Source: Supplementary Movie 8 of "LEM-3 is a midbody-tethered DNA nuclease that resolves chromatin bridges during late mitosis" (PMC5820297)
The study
The authors film early C. elegans embryos to find out where the DNA nuclease LEM-3 is during cell division, what controls its location, and what it does to chromatin bridges, which are DNA links between separating chromosomes.

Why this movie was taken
LEM-3 has two serines, S192 and S194, in a sequence that fits the target site of the kinase AIR-2 (Aurora B). Both were changed to alanine by genome editing, so they cannot be phosphorylated. This embryo carries the mutant protein; no RNAi treatment is listed for this movie. Left panel: GFP::LEM-3 (the mutant form). Right panel: mCherry::H2B, a histone that marks chromatin. Both panels show the same embryo, live, by spinning-disk confocal microscopy, in grey. The methods give one image every 10 s; no clock or scale bar is visible in the frames supplied. The printed intensity scale is 0 to 20000 in both panels.

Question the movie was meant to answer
Where, if anywhere, is the mutant LEM-3 signal during early embryonic division, and how do the chromosomes behave?

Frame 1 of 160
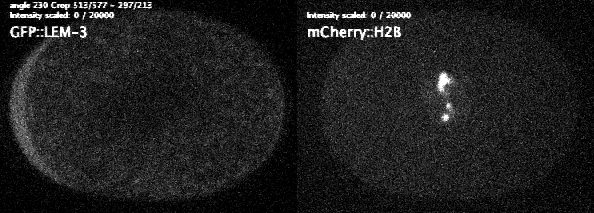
This is a one-cell C. elegans embryo, apparently in its first mitosis. Its chromosomes are holocentric, so spindle microtubules attach along their length, line them up across the spindle and pull the sister chromatids apart. A cleavage furrow then closes onto the central spindle, leaving a midbody between the daughters. DNA still linking the chromatids at that point forms a chromatin bridge that must be resolved before the cells can separate safely. In other work, LEM-3 gathers at the midbody, where it can cut such bridges; AIR-2, in the chromosomal passenger complex, moves from chromosomes to the central spindle and midbody. Because S192A and S194A remove the candidate AIR-2 sites, this embryo tests whether LEM-3 needs those phosphates to localize.

The chromosomes are now condensed: H2B marks one large mass and two smaller bodies, roughly aligned across the long axis near mid-embryo. This suggests prometaphase or early metaphase, although the gaps could be chromosomes lying outside the optical section. Mutant LEM-3 is faint and diffuse in the cytoplasm, with no enrichment at the chromatin. The brighter crescent at one end is of uncertain origin, perhaps eggshell or out-of-focus fluorescence. With no furrow or midbody yet, the key site cannot be judged.

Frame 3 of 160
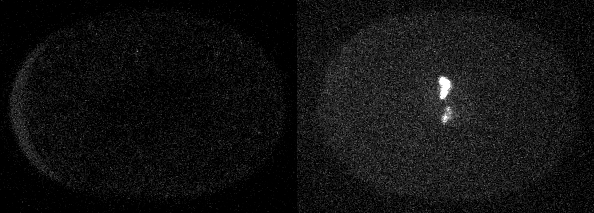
The chromosomes are probably still congressing: spindle microtubules and motors push and pull them along their holocentric length until the sister kinetochores face opposite poles and all lie in one plate. H2B now marks a denser, more elongated main mass, and the two smaller bodies have become a looser cluster closer to it, still on the same line across the embryo. A gap remains, so the plate looks incomplete in this optical section. Chromosomes tilting into or out of focus could give the same change, and the two groups might even be the two parental sets, not yet mixed. No sister separation is visible, so anaphase has not begun.

Mutant LEM-3 signal falls in the cytoplasm and the end crescent together, in one step. Protein breakdown would hardly be so sudden and uniform, so bleaching or a change in acquisition is likelier. No LEM-3 gathers on the chromosomes.

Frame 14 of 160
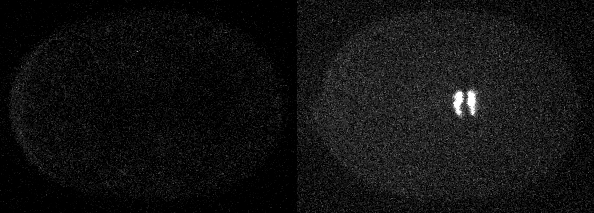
The embryo completes metaphase and enters anaphase. The smaller chromosome group joins the larger one, forming a single, narrow plate by about frame 10. The plate holds until frame 12, and by frame 14 two parallel H2B plates lie side by side, so the sisters parted within about 20 s. This abrupt, synchronous split fits the anaphase-promoting complex releasing separase to cut cohesin once all kinetochores are attached. No H2B bridge shows in the gap, though a thin DNA thread could escape detection.

The chromosomes also shift away from the crescent end. In wild-type zygotes, stronger cortical dynein pulling draws the spindle posteriorly, so that is probably happening here. A faint H2B spot passing at the crescent end, perhaps a polar body, would make that end anterior.

Mutant LEM-3 stays diffuse, with no enrichment on or between the separating chromatids. After its earlier sharp drop the cytoplasmic signal is almost steady, while the crescent fades slowly. The crescent lies outside the H2B-outlined cytoplasm, so it is probably fluorescence at the eggshell or in the space beneath it, not LEM-3 at the cell cortex. No furrow is visible, so the midbody test is still ahead.

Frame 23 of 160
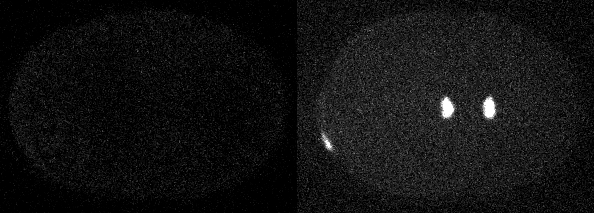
The anaphase spindle is pulling the sister chromatids apart without leaving a visible link. The H2B-marked sets separate from about 2 to 8 µm (my estimate, taking the embryo as about 50 µm long) over roughly 90 s, fastest in the first 10 s and slowing by frame 20. In wild-type zygotes most of this movement is spindle elongation, from cortical dynein pulling on astral microtubules and outward forces in the central spindle.

The set farther from the crescent end travels more and swings to one side at frames 15, 18 and 21, returning between. This fits stronger, rocking posterior pulling. A bright H2B body, probably a polar body coming into focus, now lies at the crescent end, strengthening its identification as anterior. Both sets become shorter and thicker, probably as chromosomes gather toward the poles; their brief dimming at frames 18 and 19 is probably a focus shift.

The cortex is probably starting to furrow: by frames 22 and 23 the outline dips by about 1.5 µm on both sides, level with the gap between the chromatid sets. Mutant LEM-3 stays near background, with no enrichment between the sets, where the central spindle should be. No midbody should exist yet, so recruitment to it remains untested.

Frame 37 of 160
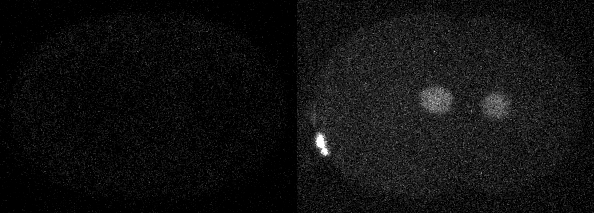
The embryo exits mitosis, rebuilds two daughter nuclei and furrows between them. H2B masses stay compact to frame 25, loosen by frames 28 to 30, and become round, much larger and dimmer by frame 37, at about 5 to 6 µm across (my estimate). As CDK1 activity falls, phosphatases probably allow chromatin to decondense and nuclear envelopes to reform, with import swelling the nuclei. The polar body stays bright at frame 37, so H2B is mainly spreading through a larger volume rather than bleaching. The anterior nucleus now looks larger, as expected for AB over P1, but the order was reversed at frame 32, so focus contributes.

Cytokinesis is under way. The outline dents by about 3 µm on both sides by frames 26 to 27, roughly 130 s after the sisters parted, and the dents persist between the nuclei, where an actomyosin ring guided by the spindle should constrict. The nuclei move from about 8 to 11 µm apart, mostly after frame 32, and no H2B bridge joins them.

Mutant LEM-3 shows no focus between the nuclei. This says little yet: in the paper's YFP::LEM-3 control movie the midbody focus becomes clear only about 320 to 350 s after the sisters part, and this embryo is at about 240 s.

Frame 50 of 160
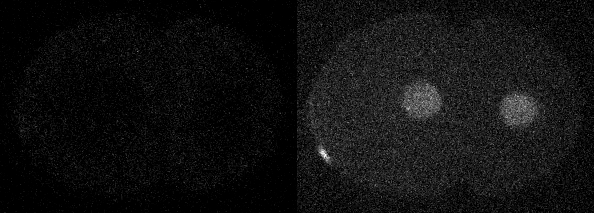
The embryo now appears to be two interphase cells, AB and P1, each centring its own nucleus. The furrow dents on both sides remain as sharp notches, about 54% of the way from the anterior end. That fits a completed or nearly completed, unequal cleavage, although no continuous membrane is resolved. The nuclei move from about 11 to 18 µm apart in 130 s, slowing after frame 46, probably as dynein pulls centrosome-attached nuclei into each cell. P1's nucleus now sits near its cell's centre, while AB's still lags toward the division plane. Both have grown to about 7 µm, as import-driven swelling predicts. P1's fading at frame 46 and return by frame 50 reflects focus, not envelope breakdown.

Two anterior H2B bodies, probably both polar bodies, further support this polarity. No H2B bridge crosses the division plane. In the paper's YFP::LEM-3 control movie an unmistakable focus sits between AB and P1 from about 320 to 350 s after the sisters part. This embryo passes that age at frames 46 to 48, yet mutant LEM-3 shows no focus in any single frame. At most a faint excess persists midway between the nuclei over frames 42 to 46, hardly above noise. Recruitment is therefore weak or absent here, unless the midbody lies outside this plane, and focus does drift near frame 46.

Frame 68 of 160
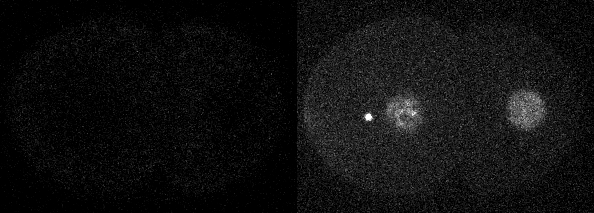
AB enters mitosis ahead of P1. At frame 62 H2B is still nearly even in both nuclei; by frame 68 AB's has gathered into bright clumps around darker space, the sign of prophase condensation by condensin, while P1's remains smooth. Both nuclei blur out of focus around frames 65 to 66, so the onset is not timed exactly. In wild type, AB leads by about two minutes because it receives more PLK-1, and P1 has later DNA replication and a stronger CHK-1 delay [PMC7859328]. AB's nucleus keeps centring, moving about 3 µm anteriorly, probably by dynein; the nuclei are now about 22 µm apart.

A compact H2B body appears within AB's outline at frame 65, just as the nuclei blur, and is still there at frame 68. Two rim bodies are also visible at frame 65. The inner body is probably the second polar body lying against AB's upper or lower surface, seen as the focal plane shifts, while the rim pair may be two masses of the first. AB cells do engulf the second polar body, but normally about 5 minutes after the 4-cell stage [PMC11581207], so uptake this early is less likely. A micronucleus is also less likely.

Mutant LEM-3 is faintly cytoplasmic, with darker nuclear areas at frame 56, and still forms no midbody focus.

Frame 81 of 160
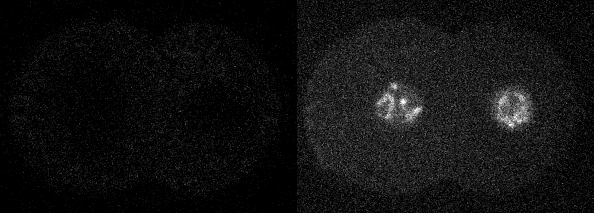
P1 now follows AB into mitosis while its nucleus moves toward AB. P1's H2B is smooth at frame 68, becomes patchy around frame 75 and by frame 81 forms bright clumps, mostly near the nuclear edge. It thus reaches AB's frame 68 state roughly 70 to 110 s late, near the wild-type lag. AB's chromatin has meanwhile resolved into separate bright bodies. They remain scattered within a rounded area and have not formed a plate, so AB is in late prophase or early prometaphase; envelope breakdown cannot be confirmed.

P1's nucleus moves about 2.5 µm anteriorly, mostly after frame 75. In wild type, dynein draws P1's nucleus and centrosomes toward the cortex facing AB as they rotate onto the long axis, which is probably happening here, though centrosomes are unlabelled.

Mutant LEM-3 appears excluded from P1's nucleus, supporting a weak cytoplasmic pool, and still forms no focus between the cells.

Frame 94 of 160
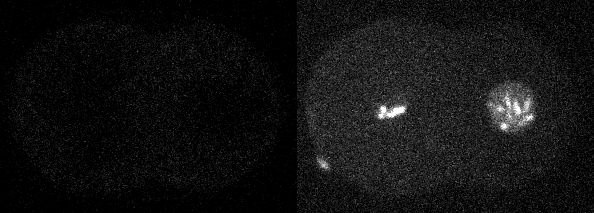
AB congresses its chromosomes into a metaphase plate while P1 is still in prophase. AB's chromatin forms two groups by frame 83, flattens toward one line at frame 87, becomes a nearly continuous plate by frame 90 and shortens from about 7.5 to 5 µm by frame 94. Spindle microtubules and motors probably drive this. The plate lies along the embryo's long axis, so AB's spindle is probably transverse, as in wild type. The forked end at frame 94 may be plate tilt; the sisters have not separated.

A diffuse H2B halo around AB's chromosomes fades over frames 85 to 88, probably as unbound histone escapes a permeable envelope; AB was therefore likely still in late prophase at frame 81. P1 retains such a haze within a sharp round border, suggesting an intact envelope. Its nucleus swells slightly, from about 7.3 to 8.2 µm, probably through import, as its chromatin resolves into rods.

Mutant LEM-3 forms no focus between the cells or on AB's plate. Its weak signal is lowest in a zone about 16 µm long across the embryo and 8 µm wide around the plate. That zone outlasts the halo, so the spindle region as a whole, not only an intact nucleus, holds little signal.

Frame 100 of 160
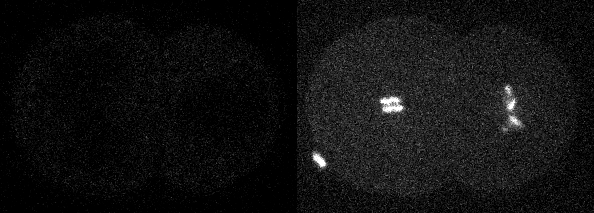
AB enters anaphase just as P1's nuclear envelope becomes permeable. AB's H2B plate stays single through frame 98, thickens at frame 99 and is two parallel plates about 1.5 µm apart by frame 100, a synchronous split that again fits separase cutting cohesin. The sisters part across the embryo's long axis, which strengthens the case for a transverse AB spindle. Faint H2B signal between them could be trailing chromatin or blur; at this early stage it is not evidence of a bridge.

P1's diffuse H2B haze persists to frame 96, then fades and is nearly gone by frame 100, probably as free histone leaks out, roughly 110 s after AB's did. Its chromosomes simultaneously collapse from scattered rods toward a line across the embryo, still gapped, so P1 is in prometaphase. That orientation suggests a spindle along the long axis, supporting the earlier inference of rotation.

Mutant LEM-3 shows no enrichment on either chromosome set; AB's midbody has yet to form.

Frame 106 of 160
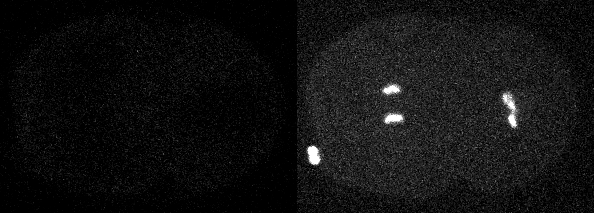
AB separates its sister chromatids cleanly, while P1 gathers its chromosomes into a metaphase plate. AB's two H2B sets move from about 1.5 to 5.5 µm apart in 60 s (my estimate), at roughly 1 µm per 10 s until frame 103, then more slowly. In wild type, central-spindle sliding and cortical dynein pulling on astral microtubules probably drive most of this. The faint signal between the sets at frame 100 leaves no visible link, so it was probably blur or briefly trailing chromatin. Both sets dim until frame 103 and recover at frame 104, which is focus drift, not chromatin change.

P1's gapped line is almost continuous by frame 102, then shortens from about 8 to 6 µm. It remains one tilted, kinked plate, with no sister separation, lying across the long axis as expected after spindle rotation.

Mutant LEM-3 shows no enrichment between AB's sets. No AB furrow is apparent, so this midbody test remains ahead.

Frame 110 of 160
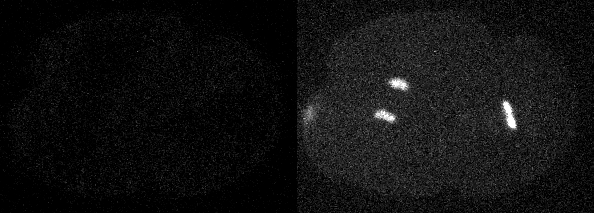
AB swings its anaphase spindle toward the embryo's long axis and is probably starting cytokinesis. Its H2B sets separate only from about 5.5 to 6.7 µm, but their axis turns by roughly 25 to 30°, mostly after frame 108: one set shifts posteriorly, the other anteriorly. P1's plate keeps its tilt, so the whole embryo is not rolling. In wild type, AB's spindle skews this way under eggshell confinement and cortical forces; if it continues, the posterior-shifting set should go to ABp and the other to ABa.

A dent appears at the anterior end by frame 109, where a transverse spindle should place a furrow. The polar body slides about 8 µm toward it while blurring, probably carried by cortical flow.

P1's plate loses its kink by frame 109, becoming straight and continuous, without sister separation. Mutant LEM-3 shows no enrichment between AB's sets or at the dent, but no midbody should exist yet.

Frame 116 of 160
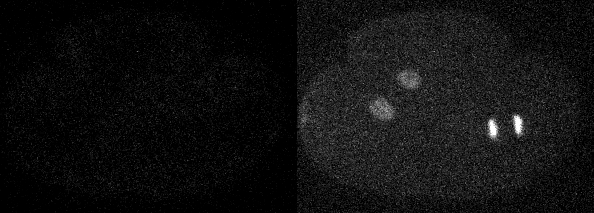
P1 enters anaphase while AB finishes mitosis. P1's H2B plate is still single at frame 111 and clearly double at 112, about 120 s after AB's split, so the second-division lag persists through the metaphase-to-anaphase transition. P1's sister sets separate at about 0.9 µm per 10 s until frame 115, then slow, reaching about 4.6 µm with no visible bridge. The wild-type posterior shift of P1's spindle is not evident: the anterior set moves farther.

AB's sets change from bars into dim, rounded masses about 4 µm wide by frame 116. P1's chromatin stays bright, so this is probably decondensation with nuclei reforming, though focus adds some dimming. AB's axis swings another 20° or so, supporting the ABa and ABp assignment. The outline now bulges around the prospective ABp, with a notch toward ABa, strengthening the case for a furrow.

Mutant LEM-3 forms no focus between AB's nuclei; a faint, diffuse patch near the notch is barely above noise. An AB midbody may only now be forming.

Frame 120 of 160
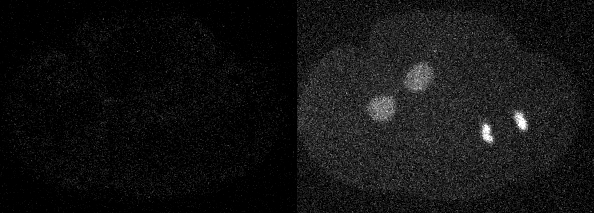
AB is completing nuclear reassembly while P1 continues anaphase. AB's H2B masses swell from about 4 to 5 µm and stay visible even when focus drift dims P1's chromatin at frames 118 and 119, so they are probably nuclei growing by import, not just blurred chromosomes. They move from about 7 to 8.5 µm apart, and their axis turns only a few degrees more toward the embryo's long axis. The notch between prospective ABa and ABp is sharper by frame 120, supporting an advancing furrow.

P1's sister sets part from about 4.5 to 6.2 µm, with the axis tilting by about 10°. Much of the apparent final jump may reflect the returning focus. Both sets are again bright and compact by frame 120, so P1 has not begun decondensing.

No H2B bridge is visible in either division. Mutant LEM-3 shows only a faint speck between AB's nuclei at frame 120, near noise; it must persist before it counts as midbody signal.

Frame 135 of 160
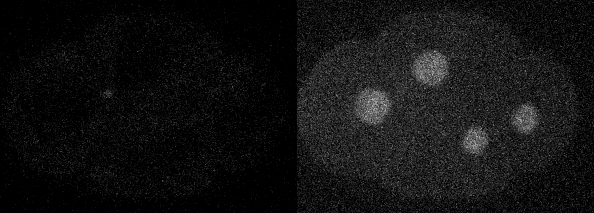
P1 completes anaphase and exits mitosis, bringing the embryo to an apparent four-nucleus stage. P1's H2B sets broaden by frame 125, become dim ovals by frame 130 and are round, about 4.7 µm wide, by frame 135. AB's nuclei stay visible and grow to about 6 µm, so P1's dimming is mostly decondensation into re-forming nuclei, with focus contributing around frame 127. The sister nuclei move apart, from about 8.5 to 12 µm in AB and 6 to 10 µm in P1, with no H2B bridge. The rhomboid layout fits ABa, ABp, EMS and P2, though membranes are unresolved.

A mutant LEM-3 focus appears between ABa and ABp at frame 133 and is clearer at 135, about 1.3 µm off the line between the nuclei, where their midbody should be. No H2B body coincides, arguing against a polar body. It comes about 330 s after AB's sisters parted, close to the 320 to 350 s at which the focus becomes clear in the first division of the paper's YFP::LEM-3 control movie. Some mutant protein therefore probably reaches this midbody, and on a normal schedule, although the spot may have drifted into focus. Nothing similar appears between P1's daughters.

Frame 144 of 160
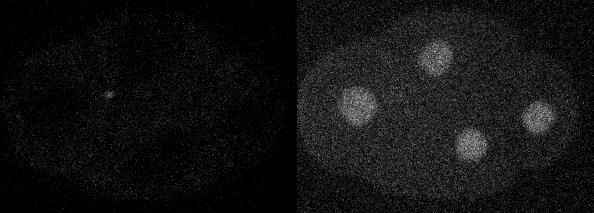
The four cells are in early interphase, spacing and refilling their nuclei. ABa and ABp nuclei move from about 12 to 16 µm apart and EMS and P2 nuclei from about 10 to 13 µm, probably as dynein centres each in its cell. EMS and P2 nuclei grow from about 4.7 to 5.7 µm, consistent with import; ABp's slight shrinkage is probably focus.

The mutant LEM-3 focus brightens until about frame 137, then persists through frame 144 and stays put while both AB nuclei withdraw. It now stands out clearly from the cytoplasm, which rules out noise and suggests anchoring at the cell boundary, as a midbody would be. Because it stays while the nuclei move, its distance from the line between them grows from about 1.3 to 3 µm, toward EMS. A remnant of the first midbody is possible, but no focus was seen there earlier, so AB's own midbody is the simpler reading. Only a faint, inconstant H2B haze appears nearby, perhaps an out-of-focus polar body; no bridge is resolved.

P1's daughters still show no focus, but at AB's delay one would be expected only about now.

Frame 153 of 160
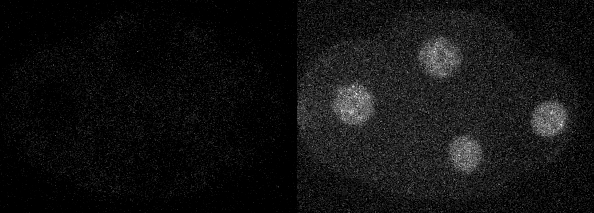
ABa appears to be starting prophase while the other nuclei are still spacing and growing. ABa's H2B is nearly even at frame 151 and patchy with bright grains by frame 153, and ABp is slightly uneven, as early condensin-driven compaction would give. This comes about 530 s after AB's split, close to the interval between the first anaphase and AB's own prophase. P2's few brighter grains are too weak to call. EMS and P2 nuclei move from about 13 to 16.5 µm apart, ABa and ABp only from about 17 to 18 µm, so AB's daughters are nearly centred. EMS's dimming at frame 149 is focus.

The mutant LEM-3 focus between ABa and ABp vanishes between frames 144 and 145 and does not return. ABp's nuclear outline enlarges at about the same time, so the focus probably left the plane, though midbody release or engulfment is possible. A second, fainter focus appears at frame 145 between EMS and P2 and recurs at the same place through frame 153, clearest at 146 and 152. It comes about 330 s after P1's sisters parted, the same delay as in AB, so it is probably their midbody, lying 3 to 4 µm off the nuclear line toward ABp. LEM-3 looks darker over ABa's nucleus, consistent with a cytoplasmic pool.

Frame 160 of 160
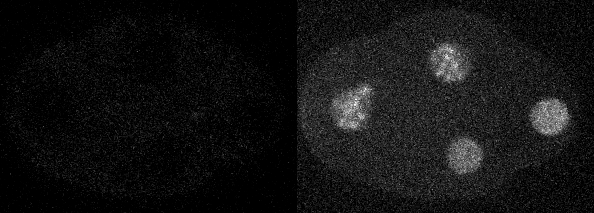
The two AB daughters advance through prophase nearly together, while EMS and P2 lag. ABa's chromatin becomes coarsely clumped and its outline loses its roundness from frame 158, drawn into a corner on the side toward ABp. ABp clumps by frames 158 to 159 but stays nearly round, so ABa is probably slightly ahead. In wild-type embryos centrosomes can dent the prophase nucleus, which may shape ABa here; early envelope breakdown is an alternative, and no plate has formed. EMS and P2 remain smooth, so P2's earlier grains were not condensation, and the AB-before-P1 lag passes to their daughters.

The faint mutant LEM-3 focus between EMS and P2 stays in place to the end and is clearest at frames 154, 155 and 157. It lies about 4 µm off the EMS–P2 nuclear line toward ABp; its onset at AB's delay favours their own midbody over an older remnant. Both second-round divisions thus bring mutant LEM-3 to a probable midbody at about the control time, clearly in AB and faintly in P1, while the first division showed no definite focus. No chromatin bridge is resolved.

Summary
In this embryo, spindles separate holocentric chromosomes, nuclei reform, and cells should part at midbodies, where LEM-3 can cut bridges in other work. At the nominal 10 s per frame, and counting the repeated opening image once, the zygote's chromosomes joined one plate by about 80 s, and their sisters had parted by 120 s. A furrow began at about 200 to 250 s, nuclei reformed by 350 s, and the embryo divided unequally, probably into AB and P1. AB's chromatin was condensing by 660 s, with P1's following at about 730–790 s. AB entered anaphase by 980 s across the long axis, then its spindle swung about 45–55° toward that axis; P1 followed at 1100 s. Four nuclei were present by 1330 s, arranged as in a normal ABa, ABp, EMS and P2 embryo. The AB daughters were in prophase by 1580 s, while EMS and P2 nuclei stayed smooth. No division left a visible chromatin bridge. Mutant LEM-3 stayed faint and diffuse apart from one clear and one faint focus, each appearing about 330 s after its cell's sister chromatids parted.

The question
The movie answers this partly. Mutant LEM-3 shows no convincing enrichment on chromosomes or between separating sisters (frames 14–23, 100–120), and no definite focus between AB and P1 after the first division (frames 37–94), where the paper's YFP::LEM-3 control movie has an unmistakable one from about 320–350 s after the sisters part. A distinct focus does appear between ABa and ABp at frames 133–144, and a fainter one between EMS and P2 at frames 145–160. Both come at the control's delay, so they are probably midbodies, although both lie off the lines joining sister nuclei. Chromosomes align and separate in all three completed divisions without a resolved bridge. Midbody recruitment therefore looks reduced and variable, not lost or delayed. The laboratory later summarised that mutating these phosphorylation sites largely attenuates LEM-3 midbody localization [PMC11975286]. In this movie alone, near-background signal, early fading, one optical section and a control with a different tag leave the serines' contribution unproven.

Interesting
1. P1 trails AB by about 70–110 s at condensation, 110 s at histone-haze loss and 120 s at anaphase. The delay probably arises mostly before mitotic entry, with mitosis itself taking similar time in both cells. I am moderately sure, as focus blurs the onsets. Labelled nuclear envelopes and DNA-replication markers, with CHK-1 depletion, would locate it.

2. Mutant LEM-3 signal is low over nuclei, as known for LEM-3 in interphase [PMC11975286], but in metaphase the dark zone spans AB's whole spindle region, about 16 by 8 µm, after the envelope has become permeable. Envelope opening therefore does not visibly bring LEM-3 onto chromosomes. Confidence in the zone is good, as the control shows it too; the cause is unsure, because autofluorescent yolk excluded from the spindle could look the same. An untagged control and a yolk or tubulin marker would test this.

3. ABa's prophase nucleus is drawn into a corner facing ABp, while ABp's stays nearly round (frames 158–160). Centrosome-linked pulling may deform it, or its envelope may already be opening. Confidence in the shape is moderate, in the cause low. Imaging tubulin, centrosomes and lamin, with timed dynein inhibition, would distinguish these.

